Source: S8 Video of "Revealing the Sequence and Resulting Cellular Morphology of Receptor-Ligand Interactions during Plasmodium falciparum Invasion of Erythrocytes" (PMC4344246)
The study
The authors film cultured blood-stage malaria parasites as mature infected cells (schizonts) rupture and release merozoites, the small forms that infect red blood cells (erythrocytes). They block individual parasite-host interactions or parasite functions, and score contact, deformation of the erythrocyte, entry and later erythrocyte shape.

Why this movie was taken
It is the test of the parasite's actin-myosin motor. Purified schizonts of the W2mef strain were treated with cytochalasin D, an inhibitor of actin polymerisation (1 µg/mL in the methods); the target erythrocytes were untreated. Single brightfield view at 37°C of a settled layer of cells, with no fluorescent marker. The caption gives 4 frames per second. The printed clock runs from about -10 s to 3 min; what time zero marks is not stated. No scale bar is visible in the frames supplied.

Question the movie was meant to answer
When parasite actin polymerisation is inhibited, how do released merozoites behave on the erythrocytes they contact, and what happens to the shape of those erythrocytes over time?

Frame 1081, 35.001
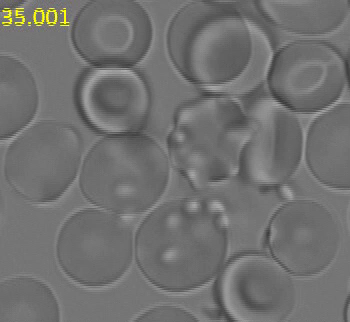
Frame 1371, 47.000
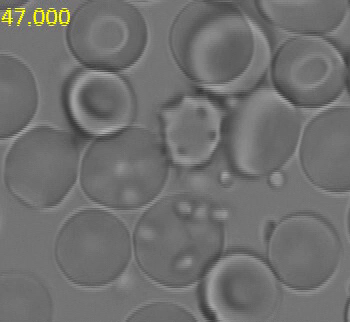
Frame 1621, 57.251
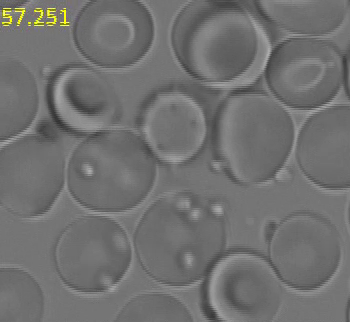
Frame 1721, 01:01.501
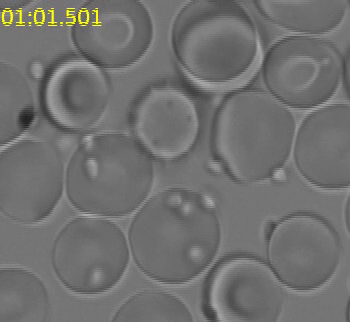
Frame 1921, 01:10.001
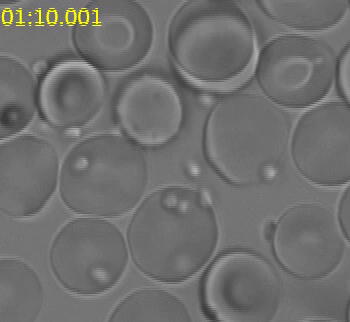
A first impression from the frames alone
The host folds in repeated pulses along nearly the same line between two merozoites, despite cytochalasin D. Seen: at about 44 s a sharp crease spans much of the cell between an upper merozoite and one lower down. The notes record similar creases at 42, 44, 45-46.5 and 48.5 s, each relaxing within about a second, and none after 49 s although the parasites stay. Steady adhesion should give a steady dent, so on-off folding suggests an intermittent process. Inference: the parasite may release and regrip, residual motor activity may pull in bursts, or a membrane stretched between two adhesion sites may snap between flat and buckled states. The last option needs no parasite force, only the distance between two contacts, so it could explain how motor-blocked parasites deform a host strongly.

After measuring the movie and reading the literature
Red cell briefly creases beneath drugged malaria parasites
One red blood cell carrying several malaria parasites treated with an actin-blocking drug creased sharply four times in about seven seconds and flattened each time; three other cells carrying two or more parasites in the same film did not, and the creases were not explained by two parasites drawing together.

Merozoites usually tug and dent a red blood cell before entering, and their actin-myosin motor is thought to supply much of the force. This movie tests that with cytochalasin D. The deciding tests for any mechanism (motor-null parasites, a dose series, faster filming) cannot be run here, and the test the reader proposed came out against the idea that spacing between two parasites drives the folding.

What is seen: one large erythrocyte, with a cluster of merozoites at its upper edge and another on its face, creases four times, at 42.0, 44.0-44.3, 45.0-46.6 and 48.3-49.0 s, and flattens each time. No crease of comparable size follows up to 69 s. The fold is not the same line each time: it is deepest beside the lower merozoite, then mid-to-lower, then twice beside the upper one. The longest episode lasts about 1.6 s.

How general it is: 1 of 4 cells carrying two or more merozoites in this movie creased; three did not, by eye at every decoded frame over the windows checked. So two bound parasites are not sufficient, and nothing here extends beyond one cell.

Does shortening cause folding? Separation fell at all four onsets, but a fold would pull the two together anyway. Creased frames are about as common at short as at long separations (6 of 39 against 6 of 49), drift-respecting tests are not significant, and later close approaches produce no comparable crease.

The best reading, at about even odds, is a short burst of ordinary pre-invasion deformation made of intermittent grips by individual merozoites. The burst lasts about 7 s and crenation follows about 38 s later, broadly in line with the paper's timeline. The mechanism is untested. The expected dimming of the gripping merozoite was not significant and also occurs without a crease. Leftover motor activity remains a serious rival: some invasion occurred under the drug with dye-loaded cells. An untreated single merozoite dents and lets go once in another movie, judged by eye, with only modest numerical support. A heparin-treated cell shows no crease.

Most of this is known in kind. The source paper says deformation can come in multiple waves and that 11.6% of drugged merozoites deform strongly, citing this movie. Light-sheet work describes transient ridges and folds, and simulations give dynamic deformation without a motor. What is left is one timed example under cytochalasin D with a shifting deepest point: four episodes in one cell.

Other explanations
1. Residual motor activity pulling in bursts (about 25%; it could also power the grips above). For: 11.6% of cytD merozoites deformed strongly; cytD with Fluo-4 cells gave 7 invasions in 17 ruptures (S2 Table) and Fig 5E shows some invasion under cytD. Genetic motor loss blocks deformation, and a weakened motor still deforms in 40% of events (PMC7644091). Against: 0 invasions in 19 ruptures for W2mef cytD without Fluo-4. Not measured in this movie.

2. Distance-driven snap-buckling between two contacts (about 10%). For: separation fell at all 4 onsets (-5.5, -1.6, -3.7, -1.7 px); rank correlation at 40-50 s is -0.55. Against: circular-shift p=0.58 (40-51 s) and 0.19 (40-69 s); creased frames are 6 of 39 at separations up to 55.5 px and 6 of 49 above, so hardly different; separation reaches 50 and 47.5 px near 62 and 65 s with no crease of threshold size; creases are one-ended; 3 other cells with two or more merozoites do not crease. A crease also shortens the distance itself.

3. Mechanical jostling by the overlapping neighbour, or a third merozoite of the upper cluster driving the fold (about 8%). The cluster was not tracked individually. Not excluded.

4. Host calcium or early echinocytosis (about 4%). Cell is flat for about 38 s before crenation; no calcium dye.

5. Optical artefact (about 3%). No duplicate frames; neighbours show no visible crease at those times.

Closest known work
Nearest: PMC4344246 (source, opened), which already states multiple waves of deformation and a strongly deforming minority under cytD. Differs: no time course under cytD and no account of where creases anchor.

PMC8206130 (opened, passages): light-sheet imaging with transient deformations, 'sometimes marked ridges or folds'; under cytD deformations were 'less apparent'. Differs: no on-off folds under cytD in passages read.

PMC7269671 (opened, passages): simulated single parasite; stochastic bonds give dynamic deformation without a motor, a uniform potential does not. Differs: simulation, one parasite, no long crease described in passages read.

PMC7644091 (opened, passages): PfMyoA loss blocks deformation; light-chain loss leaves weak deformation in 40%. Supports the residual-motor rival.

PMC4184798 (opened, passages): membrane-wrapping energetics, no pulses in passages read.

PMC5333951 (opened, word search only, no match).

Left as new: one timed example, 4 episodes in 1 cell, in a cytD movie, with the deepest point moving from one merozoite to another.

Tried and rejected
- Hessian ridge-length detector: fired on merozoite halos in nearly every host frame.
- First straight-line detector returned no output; a lighter version ran but also responds to halos, including 7.6 in the host at 50.0 s, so it is supporting evidence only.
- Naive correlation of separation with crease (rho -0.55, p=0.001): not kept, because circular shifts gave p=0.58 and 0.19.
- Merozoite dimming as proof of tilt: not kept as evidence; not significant, and dim frames occur without creases.
- S3 dent score: modest and contaminated; the S3 comparison rests on the eye.
- S10 and S12 as pulse controls: not scorable.

